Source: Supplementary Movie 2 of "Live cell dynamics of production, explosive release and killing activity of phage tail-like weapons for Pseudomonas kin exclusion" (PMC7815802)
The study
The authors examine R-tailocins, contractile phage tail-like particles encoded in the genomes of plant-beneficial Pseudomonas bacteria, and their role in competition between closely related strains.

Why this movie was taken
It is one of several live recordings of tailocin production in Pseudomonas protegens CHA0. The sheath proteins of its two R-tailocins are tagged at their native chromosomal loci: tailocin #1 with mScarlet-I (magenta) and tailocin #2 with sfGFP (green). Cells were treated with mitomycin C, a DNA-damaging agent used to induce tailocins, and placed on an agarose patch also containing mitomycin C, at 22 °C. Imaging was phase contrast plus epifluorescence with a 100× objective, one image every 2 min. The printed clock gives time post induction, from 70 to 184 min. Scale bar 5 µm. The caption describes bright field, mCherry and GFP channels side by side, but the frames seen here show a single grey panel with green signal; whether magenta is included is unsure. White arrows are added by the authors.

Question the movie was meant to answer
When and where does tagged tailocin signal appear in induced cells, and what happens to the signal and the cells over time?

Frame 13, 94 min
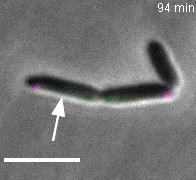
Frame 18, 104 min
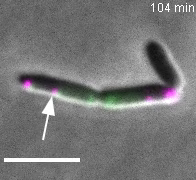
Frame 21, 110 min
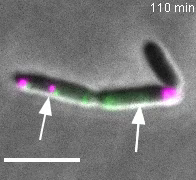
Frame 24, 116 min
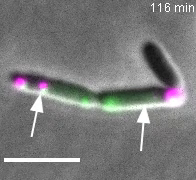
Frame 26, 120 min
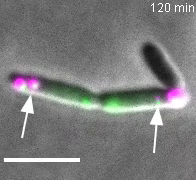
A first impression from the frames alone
The two tailocins occupy mirror-image territories in the sister cells. Frames: in both cells tailocin #1 is brightest at the outer pole, while diffuse and focal tailocin #2 fills the inner part beside the junction and thins toward the outer pole. The pattern lasts over 40 min. Inference: if the cells are sisters, the mirror symmetry points to pole age (old pole for #1, new pole for #2) rather than chance. A channel offset shifts everything the same way on the image, so it cannot produce a mirrored pattern. Simple size-based nucleoid exclusion should treat two similar particles alike, so a second factor is needed, such as different surface properties, assembly sites or assembly state.

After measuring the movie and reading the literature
Two toxin particles share poles, in unequal amounts
In a joined pair of bacteria one tagged toxin particle piles up at the two outer tips while the other is spread more evenly, but separate-colour images show both at the tips, and a third of the other cells or chains measured do not favour their ends at all.

Tests that would decide the cause come first: there is no DNA stain, no tag swap at cell scale and no division history. Pole age and nucleoid exclusion are therefore untested here, and what was countable speaks against pole age.

The first reader saw tailocin #1 at the outer poles of two joined cells and #2 on the junction side. As a colour pattern this is real in 2 of 2 cells and lasts from frame 13 to 35. But an overlay shows only the winning colour. The authors' separate sfGFP panels of these cells show #2 at the outer poles and in the moving focus too, and raw green becomes high at the left outer pole. The territories are not exclusive.

A difference of degree remains. In Movie 4, with separate channels, the outer third holds 70-81% of #1 and 21-38% of #2 in both cells of a pair. A third Movie 4 cell has 84% of #1 and 43% of #2 in its two end quarters; one Movie 5 cell has 63% and 42%. Two Movie 5 objects go the other way: a cell with 22% and 42%, and a chain with 20% and 42%. Thus ends favour #1 in 4 of 6 objects. #1 is also usually more concentrated, in 5 of 6, wherever its cluster sits.

Pole age fares poorly. #1 occupies both ends in 3 of 4 single cells, and the Movie 5 chain gathers #1 around its middle. The main pair lyses within one interval, so its outer poles may simply be the ends of one undivided cell; that is inference.

Known work offers an ordinary route: aggregates reach poles or mid-cell by diffusion and nucleoid occlusion, with patterns set by addition rate. Two similar proteins can then look different through clustering, expression or a free sheath pool. The tag is a serious confounder, since mScarlet-I-tagged #1 is shortened and less active, though the authors report that free fluorophores do not polarize.

The source describes center-to-pole movement and pictures both channels without comparing them in the passages read. Supplementary Fig. 3 only counts induced cells. Searches found no comparison of two co-produced tailocins; Dar 2021 was unavailable. What is left is a modest, tag-confounded inequality in a handful of cells.

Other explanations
1) Pole age (first reader), about 8%. FOR: outer-pole #1 in the Movie 2 and Movie 4 pairs. AGAINST: #1 at both ends in 3 of 4 single cells; in the Movie 5 chain 77-80% of #1 lies in the middle half. Not decisive: no division history.
2) Tag-driven clustering of #1, about 35% as a contributor (overlaps the best reading). FOR: tagged #1 is 101.9 nm against 157.7 nm native and less active; no swap. AGAINST: authors state free fluorophores and other tagged proteins do not polarize. T#1::sfGFP strains exist but only induction counts are shown.
3) Display or registration artefact alone, about 10%. It explains the apparent exclusion; it does not explain unequal fractions in separate channels.
4) Diffuse unassembled sfGFP sheath, or different expression timing: untested, would make #2 look broad.
5) The pair is one undivided cell. FOR: both halves lyse within one 2-min interval, frames 35-36. Not proven.

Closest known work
Nearest: PMC7815802, the source (opened, passages and figures): same cells and polar accumulation; it does not compare #1 with #2 in what I read. PMC3636022 (opened, passages): aggregates at poles and mid-cell by diffusion and nucleoid occlusion; different cargo, DNA examined. PMC4123723 (opened, passages): cluster pattern depends on addition rate. PMC10598620 (opened, passages): review repeating center-to-pole movement, citing Dar 2021. PMC5966378: search opening only. Dar 2021 could not be opened. Left as new: only a measured inequality between two co-produced tagged tailocins, in 4 of 6 objects. Seven searches found no such comparison.

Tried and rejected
R minus G as a map of territory: shows only the winning colour. Phase subtraction by shifting frame 8: approximate, left pole only, and part of its printed output was cut off. Uniform channel offset: not established, left and right foci differ. Movie 3: saturated. Movie 1 profile: right pole clipped, so used only for #1 at both poles. Background was not subtracted from Movie 4 and 5 fractions; glow from neighbours and display saturation can blur them, and Movie 5 cells A and B lie side by side. Pole age: no lineage.

